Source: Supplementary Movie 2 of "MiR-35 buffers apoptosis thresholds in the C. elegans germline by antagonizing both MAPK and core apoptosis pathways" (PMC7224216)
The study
The authors expose worms to ionising radiation and ask how microRNAs of the mir-35 family affect DNA damage-induced germ cell apoptosis, MAPK signalling and NDK-1, a protein reported to act in that pathway.

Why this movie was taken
To follow NDK-1 in living germ cells after DNA damage; it is one of two example worms. Green is GFP fused to NDK-1 at its endogenous gene; the predicted miR-35 binding site in the ndk-1 3′-UTR is mutated. A young adult was given 60 Gy, immobilised with tetramisole on agarose and imaged immediately for about 2 h (40× water objective, 1 µm z-slices). Single panel showing part of the germline. Acquisition was six images per minute, but the authors selected images to keep the target cell in focus, so frame spacing may be uneven; use the red clock (about 20:35 to 22:34, read as h:min:s). Scale bar 51 µm.

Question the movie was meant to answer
Does the level or distribution of NDK-1::GFP in individual germ cells change after irradiation, and is any change related to cell appearance or fate?

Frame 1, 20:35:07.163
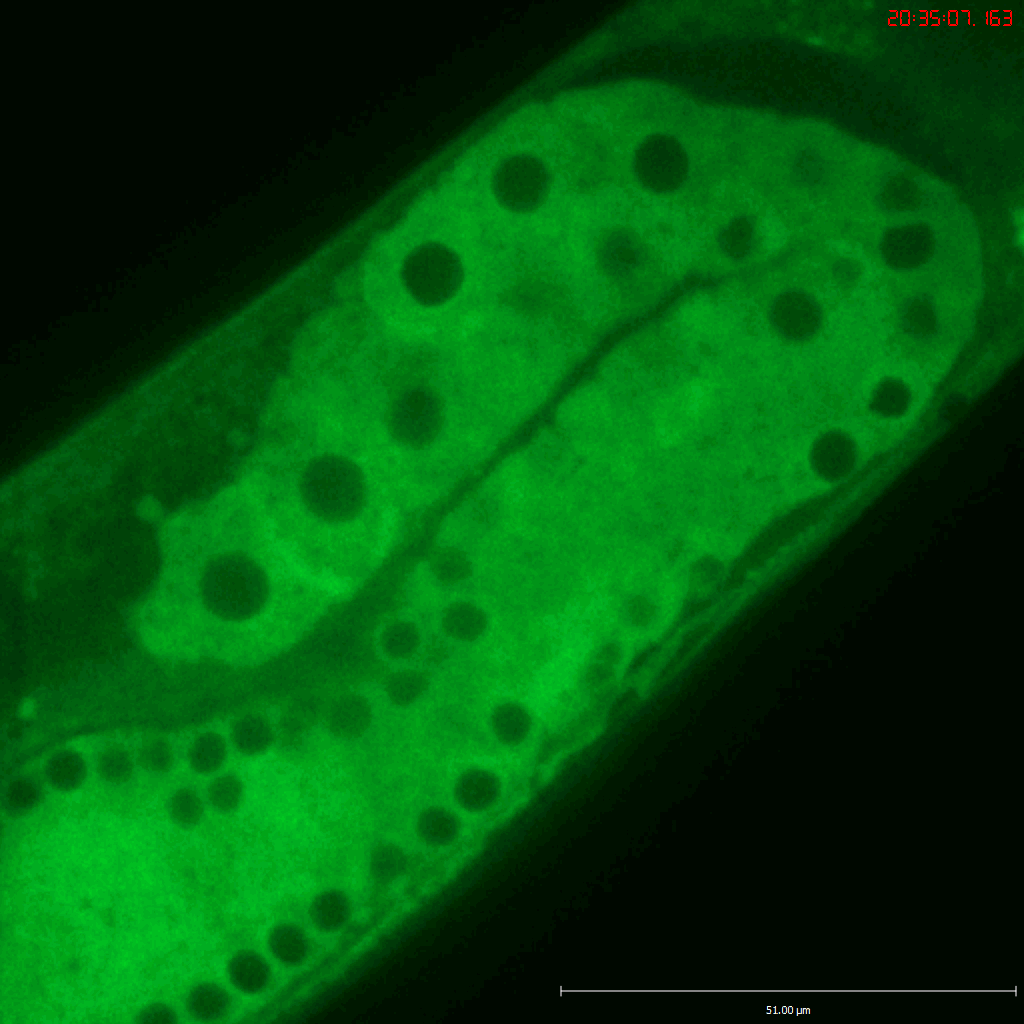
This is one arm of the hermaphrodite gonad, folded at the loop. In the distal limb, meiotic germ cells line a shared core of cytoplasm, the rachis, and most remain open to it. Past the loop, cells enlarge into oocytes: here the nuclei grow from about 4–5 µm along the distal limb to about 7 µm in the proximal limb, which lies alongside it across a thin dim boundary.

In other work, MAPK (MPK-1) signalling drives progress through pachytene. Apoptosis is concentrated in late pachytene near the loop, where sheath cells engulf the corpses. Radiation increases these deaths through CEP-1/p53, which induces egl-1 and so activates CED-4 and CED-3. NDK-1, a nucleoside diphosphate kinase, supports MAPK activation in worms [PMC7109179]. With its predicted miR-35 site mutated, changes in NDK-1::GFP should not depend on repression through that site. The movie asks whether individual damaged cells alter NDK-1 before or during death.

At the start, NDK-1::GFP fills the rachis and oocyte cytoplasm and is much weaker in nuclei, while surrounding somatic tissue is dimmer. Near the loop, germ cells already differ. One on the outer edge has a nucleus of about 4.3 µm with a pointed corner, beside rounder ones of about 5 µm, and only slightly more NDK-1 around it than in the rachis. Another, by the limb boundary, has a nucleus of about 3 µm under a faint NDK-1 arc, though a grazing section could make it look small. Neither is detached. This is the state soon after irradiation, not an unirradiated baseline, and the signal reports NDK-1 abundance, not MAPK activity.

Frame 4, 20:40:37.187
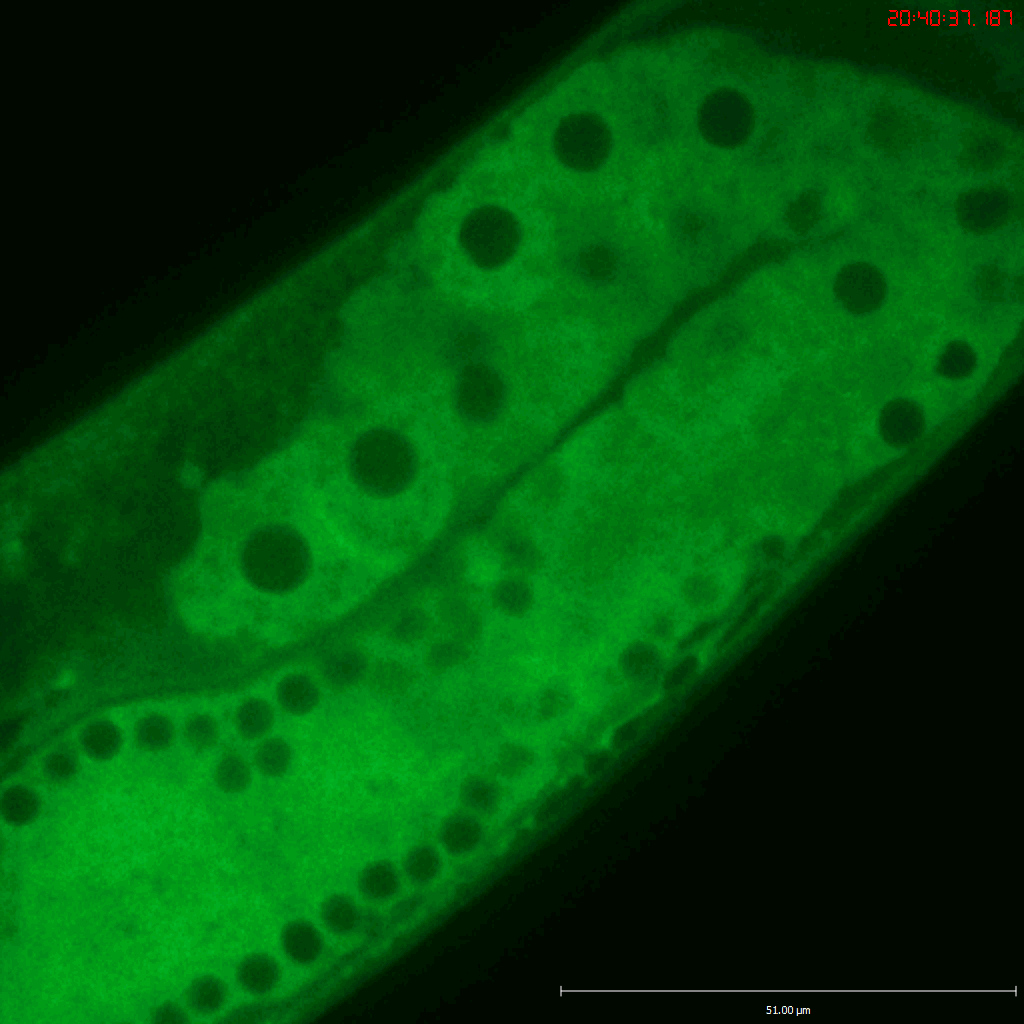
The germline keeps its overall organisation over these 5.5 minutes, with two possible local differences. In the distal limb, beside the boundary with the oocyte limb, a patch about 2.5 µm across holds some 10–20% more NDK-1::GFP than the rachis cytoplasm nearby. It is barely detectable at the start and visible from 20:36, and it stays with the same neighbouring nuclei as the worm shifts, so it is unlikely to be noise. It lies among meiotic cells approaching the loop, but it is smaller than a nucleus, so it could be the edge of a cell that is concentrating NDK-1 or simply cytoplasm brought into focus.

Near the loop, the small nucleus by the limb boundary carries its NDK-1 arc at 20:36 and 20:38, then leaves the plane by 20:40. The arc therefore belongs to that cell, but whether it is changing cannot be told. The outer-edge cell keeps its pointed nucleus at the same size, with NDK-1 around it only about 10% above the rachis.

Elsewhere NDK-1 stays cytoplasmic and low in nuclei, with no sign of nuclear entry. The dimming across rachis and oocytes is too general to be a cell-specific response and probably reflects bleaching or depth. Nuclei that appear and vanish follow focus and are not deaths.

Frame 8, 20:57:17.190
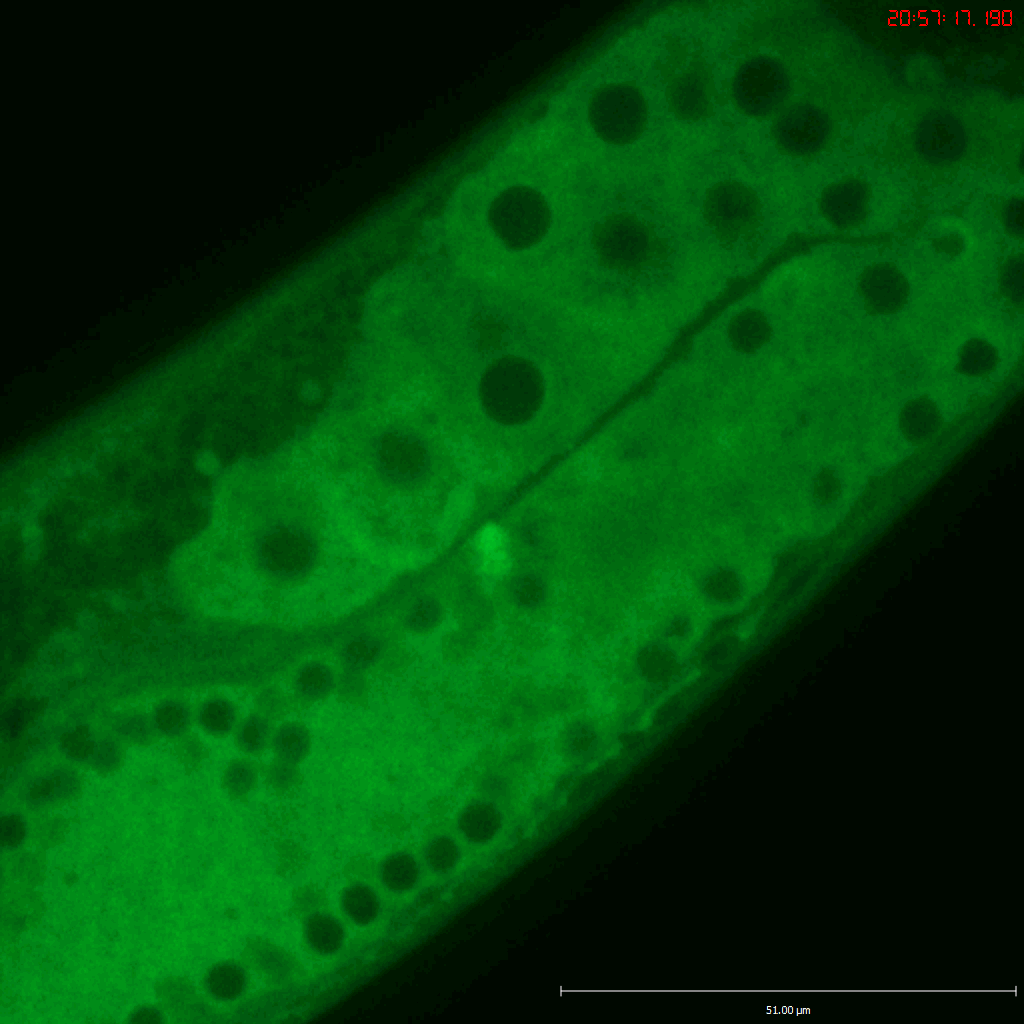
One compartment in the distal limb is now distinctly enriched in NDK-1, which strengthens the earlier suspicion. The patch, about 3–4 by 6 µm and pressed against the boundary with the oocyte limb, is already clear by 20:44. By 20:57 it holds roughly 50% more signal than nearby rachis cytoplasm, even as the germline dims overall. Such a local difference suggests a cell at least partly closed off from the rachis, since free exchange would tend to even out soluble NDK-1.

Much of the step between 20:40 and 20:44 is probably focal, because neighbouring nuclei change with it, and minutes are too short for new synthesis and GFP maturation alone. A closed cell losing water would concentrate existing protein, whereas a cell shrinking by exporting cytoplasm to the rachis would lose NDK-1 too. No dark nucleus is resolved inside, and the compartment is not clearly rounded or engulfed, so death is unproven. It could also be physiological apoptosis rather than a response to radiation.

Near the loop, the small ringed nucleus comes and goes with focus, but its rim is stronger at 20:57, about 30% above nearby cytoplasm. The outer-edge cell has not changed: its nucleus is still about 4.1 µm and its NDK-1 only about 10% raised. Other germ cells and oocytes still exclude NDK-1 from their nuclei.

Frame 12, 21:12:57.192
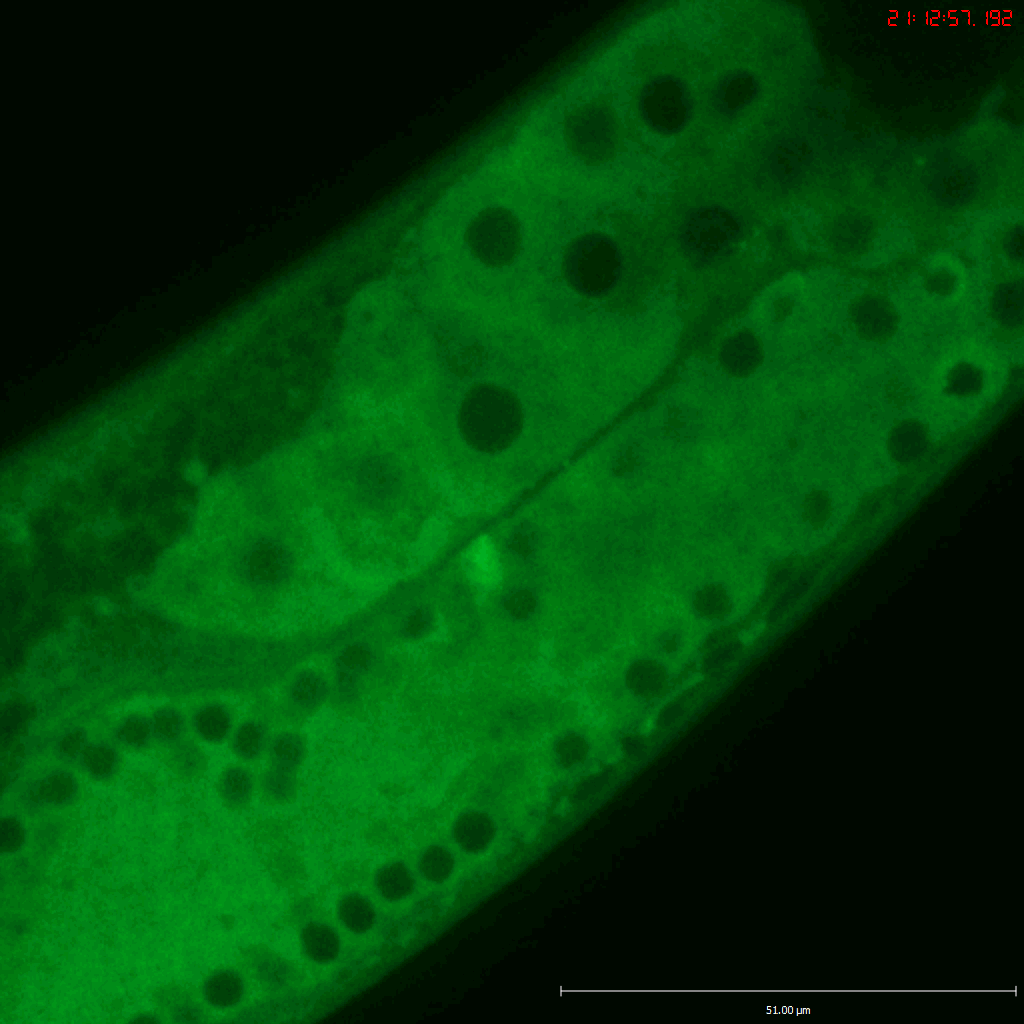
The outer-edge cell near the loop is now gaining NDK-1, so enrichment is no longer limited to one compartment. NDK-1::GFP around its pointed nucleus climbs from about 10% above the rachis at 20:57 to about 30% at 21:12, forming a halo. The halo brightens while nearby cytoplasm dims, so general bleaching cannot explain it, and an unringed neighbour shows no such rise. Its nucleus narrows slightly over the same minutes, from about 4.1 to 3.8 µm. A germ cell sealing off from the rachis and losing water would do this; new NDK-1 made within a sealed cell would also fit.

Two other cells near the loop carry thinner rims. The small ringed cell keeps its rim throughout these 16 minutes, so it is more than a passing focus effect. Another, against the boundary between the limbs, shows a faint rim by about 21:00 and a clearer one at 21:12, around a nucleus only just entering the plane, so its small size means little. Each rim could be the germ cell's own cytoplasm or an engulfing sheath cell, since NDK-1 is also found in sheath cells around dying germ cells [PMC3962447].

The first enriched patch persists without clear further accumulation, suggesting a plateau. NDK-1 remains largely outside nuclei. Neither death nor a radiation-specific cause is established.

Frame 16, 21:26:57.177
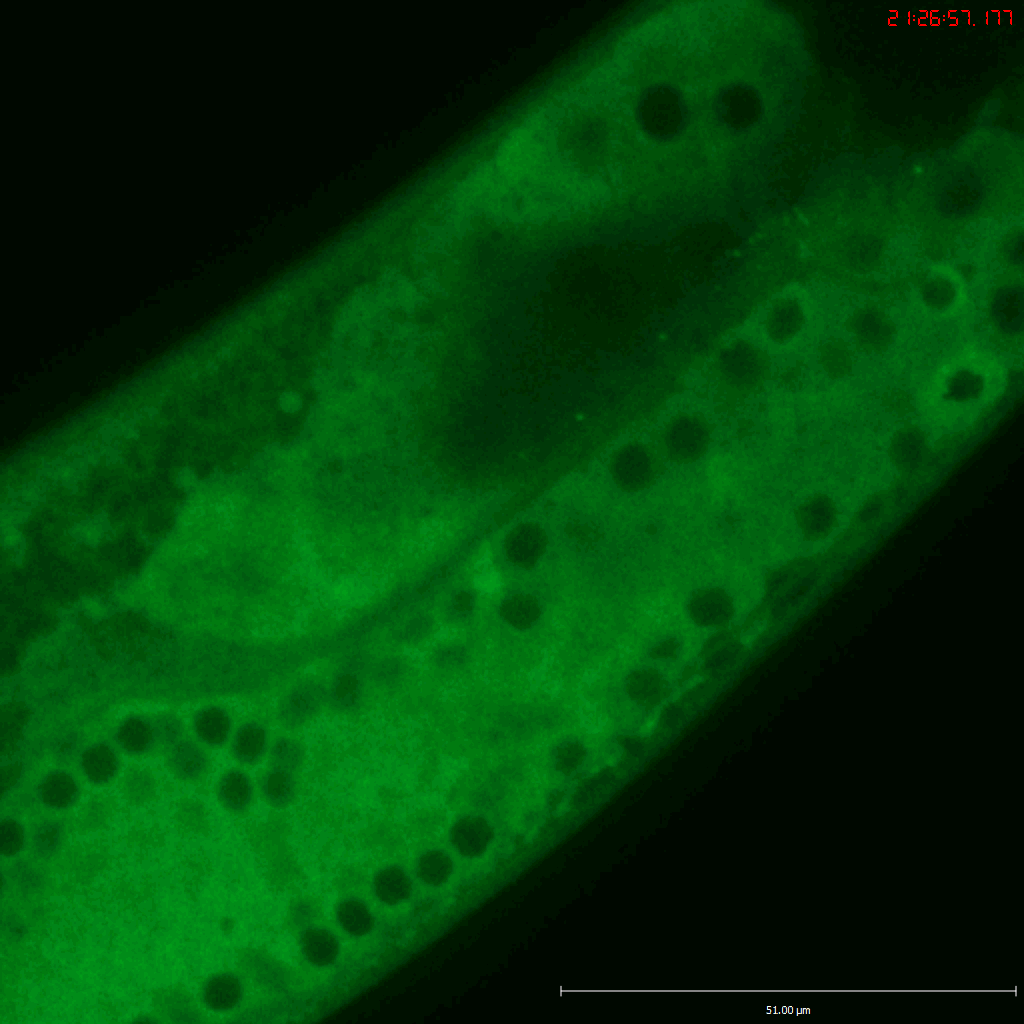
The outer-edge cell near the loop completes its NDK-1::GFP halo, now about 8 µm across and about 35% above nearby cytoplasm, so most of its rise came in the half hour after 20:57. Its nucleus keeps the pointed corner it had from the start and is narrowing further, to about 3 by 4 µm. A cell sealed off from the rachis and keeping or concentrating NDK-1 would look like this. It is a plausible early apoptotic cell, though it has not condensed into a corpse. The small ringed cell also keeps its rim.

The cell against the limb boundary now shows a rounder nucleus of about 4 µm as the plane reaches its middle, inside a rim that has become complete. The first enriched patch fades and narrows as a nucleus beside it sharpens, which could be loss of NDK-1 or a plane leaving the cell.

The dark zone spreading through the oocyte limb is probably the focal plane leaving the oocytes, not NDK-1 loss or death: nuclei across the boundary come into focus simultaneously.

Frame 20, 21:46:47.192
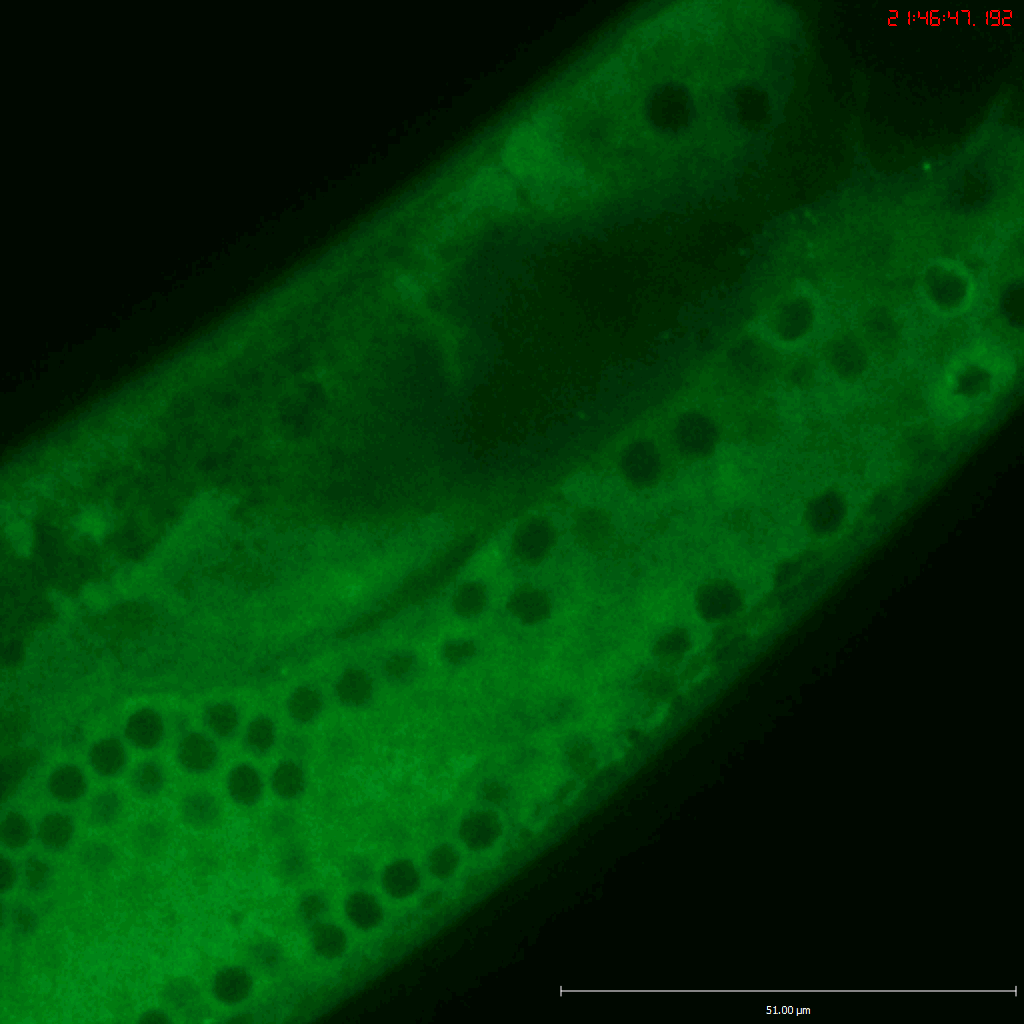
The outer-edge cell near the loop reaches a plateau over these 20 minutes: its NDK-1::GFP halo levels off at about 35–40% above nearby cytoplasm without a visible death. Its nucleus is flattened to about 3 by 4 µm, and its sectioned area has fallen by roughly a third since 20:57, when the halo began to rise. Shrinkage and enrichment thus went together in this cell, as in one losing volume while holding on to its NDK-1. It remains the best candidate for early apoptosis, but it has not rounded into a compact corpse.

The other two ringed cells keep narrow rims, at their strongest about 30% raised, around smooth, round nuclei of about 4 µm. Raised perinuclear NDK-1 therefore does not require an irregular nucleus. It could mark cells partly closed off from the rachis, and whether they are committed to die is unknown.

The first enriched patch brightens again at 21:33, then narrows to a wedge between nuclei as the plane shifts, so its earlier fading is weak evidence for NDK-1 loss. The oocyte-limb dark zone also shrinks at 21:33 before spreading again, which supports a focal cause. No nucleus visibly gains lasting NDK-1.

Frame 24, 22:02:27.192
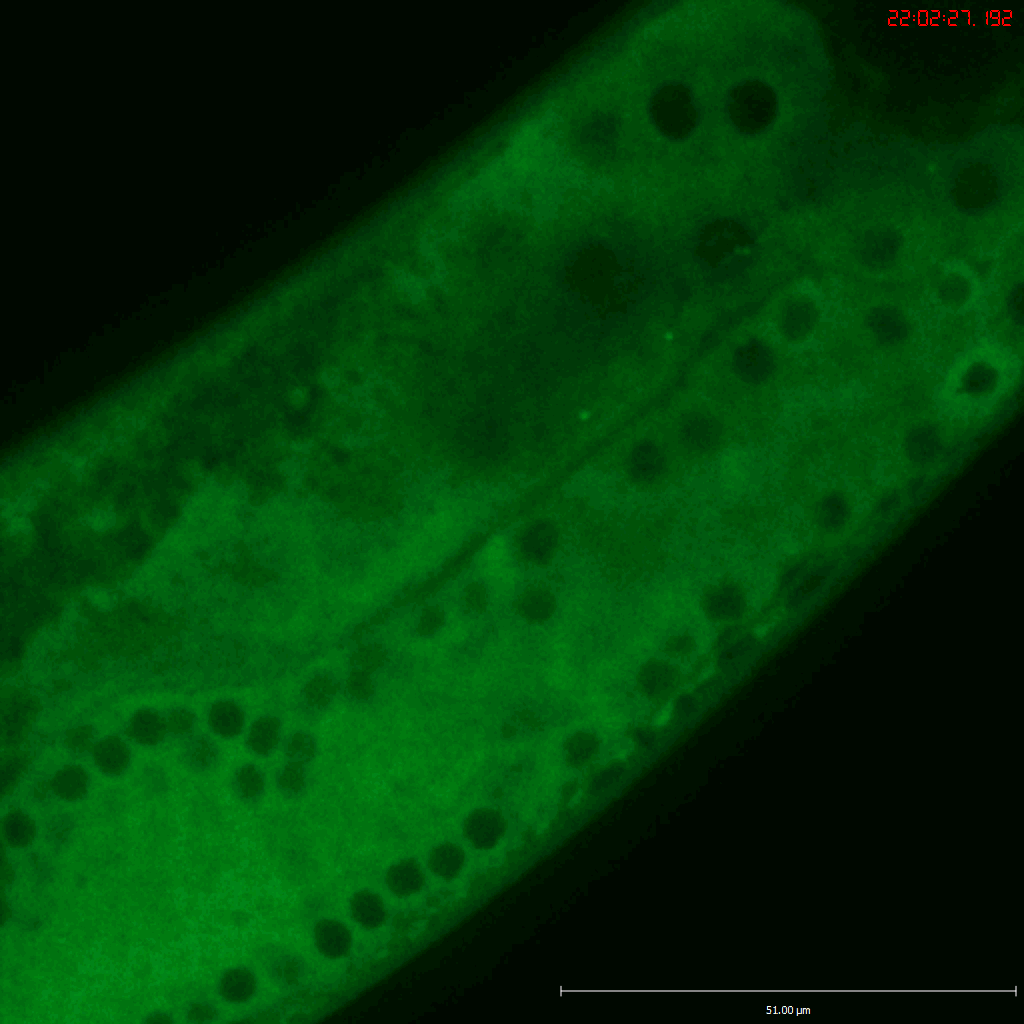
The outer-edge cell near the loop still holds the strongest local NDK-1::GFP enrichment, now for about 50 minutes since its halo became conspicuous. Both halo and nucleus are steady: the halo stays 35–40% above nearby cytoplasm and the nucleus at about 3.5 µm with its pointed edge. No compact, detached corpse has formed. In wild-type worms, dying germ cells close their rachis bridges fully 30–45 minutes before a corpse appears [PMC11376560], so a sealed but undead cell remains possible, as does one that has stalled or never closed fully.

An unringed neighbour toward the rachis weakens the link between nuclear shape and NDK-1. Its nucleus, round and about 5.5 µm when best in focus early on, is now angular and about 4 µm, yet no NDK-1 gathers around it. Nuclear shrinkage near the loop is therefore not confined to enriched cells and could reflect stress from damage or immobilisation.

The other two ringed cells keep weaker rims. The small one's nucleus looks paler, which is poor evidence for NDK-1 entry because neighbours pale and darken with focus. The first enriched patch regains its full length of about 6 µm by 21:59, so its NDK-1 has not dispersed.

In the oocyte limb, NDK-1 signal returns to much of the dark zone, and an oocyte nucleus of about 7 µm becomes visible, further supporting a focal cause rather than oocyte loss.

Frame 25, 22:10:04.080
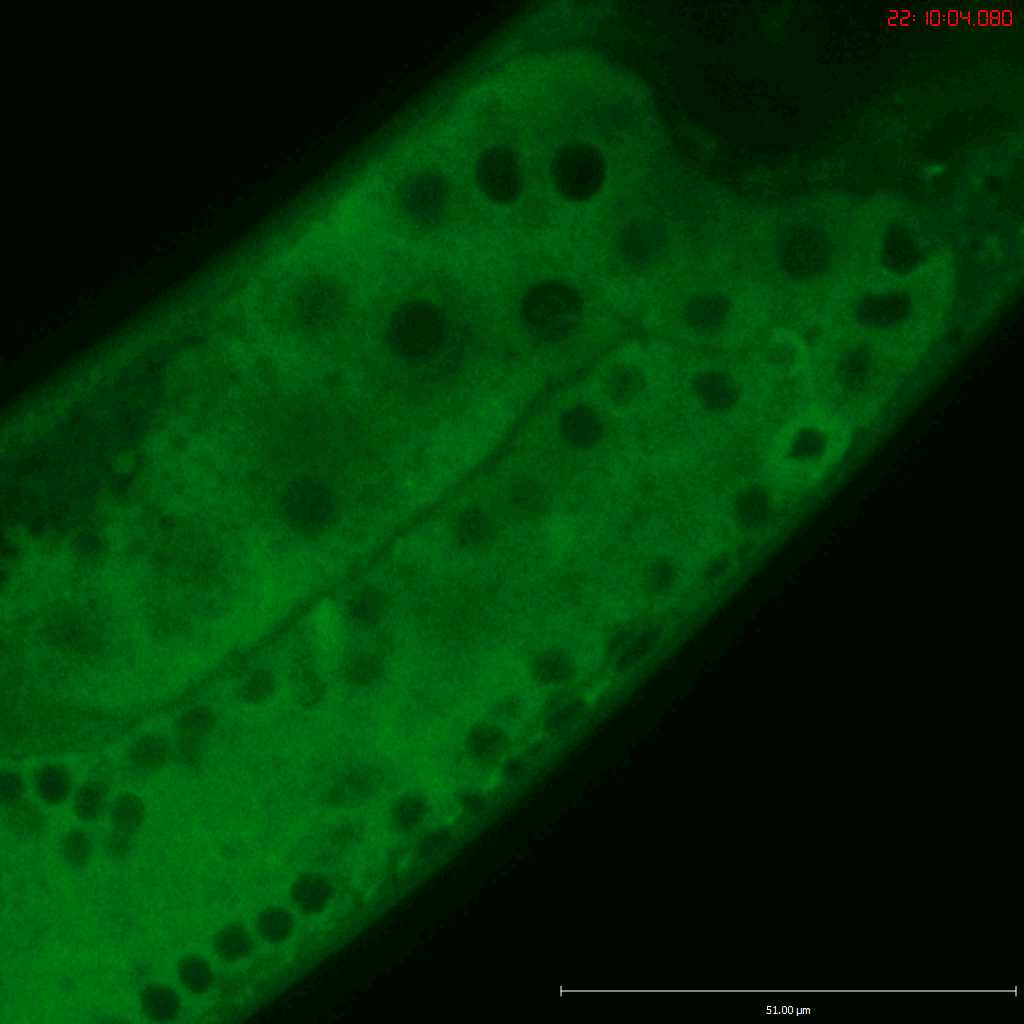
The outer-edge cell near the loop still holds its NDK-1 without resolving into a corpse, although the worm has been reframed and refocused. Its NDK-1::GFP halo remains about 8 µm across, around a nucleus of about 3.6 µm that keeps its pointed corner. A stalled or very slow early apoptotic cell would fit, as would a living cell partly closed off from the rachis.

The small ringed cell changes most: its nucleus has almost lost contrast with the cytoplasm, and its rim is now a broken arc. This could be shrinkage or NDK-1 entering the nucleus, but the plane grazing the cell's edge is simpler. The first enriched patch keeps its 3 by 6 µm extent and its contrast.

The loop end, out of view since the first minutes, returns with the flattened nucleus it had then, still without a halo, alongside an angular one. The unringed neighbour toward the rachis is also still angular. Irregular nuclear shape alone is therefore weak evidence of death. More oocyte nuclei reappear as the dark zone largely clears, again arguing against oocyte loss.

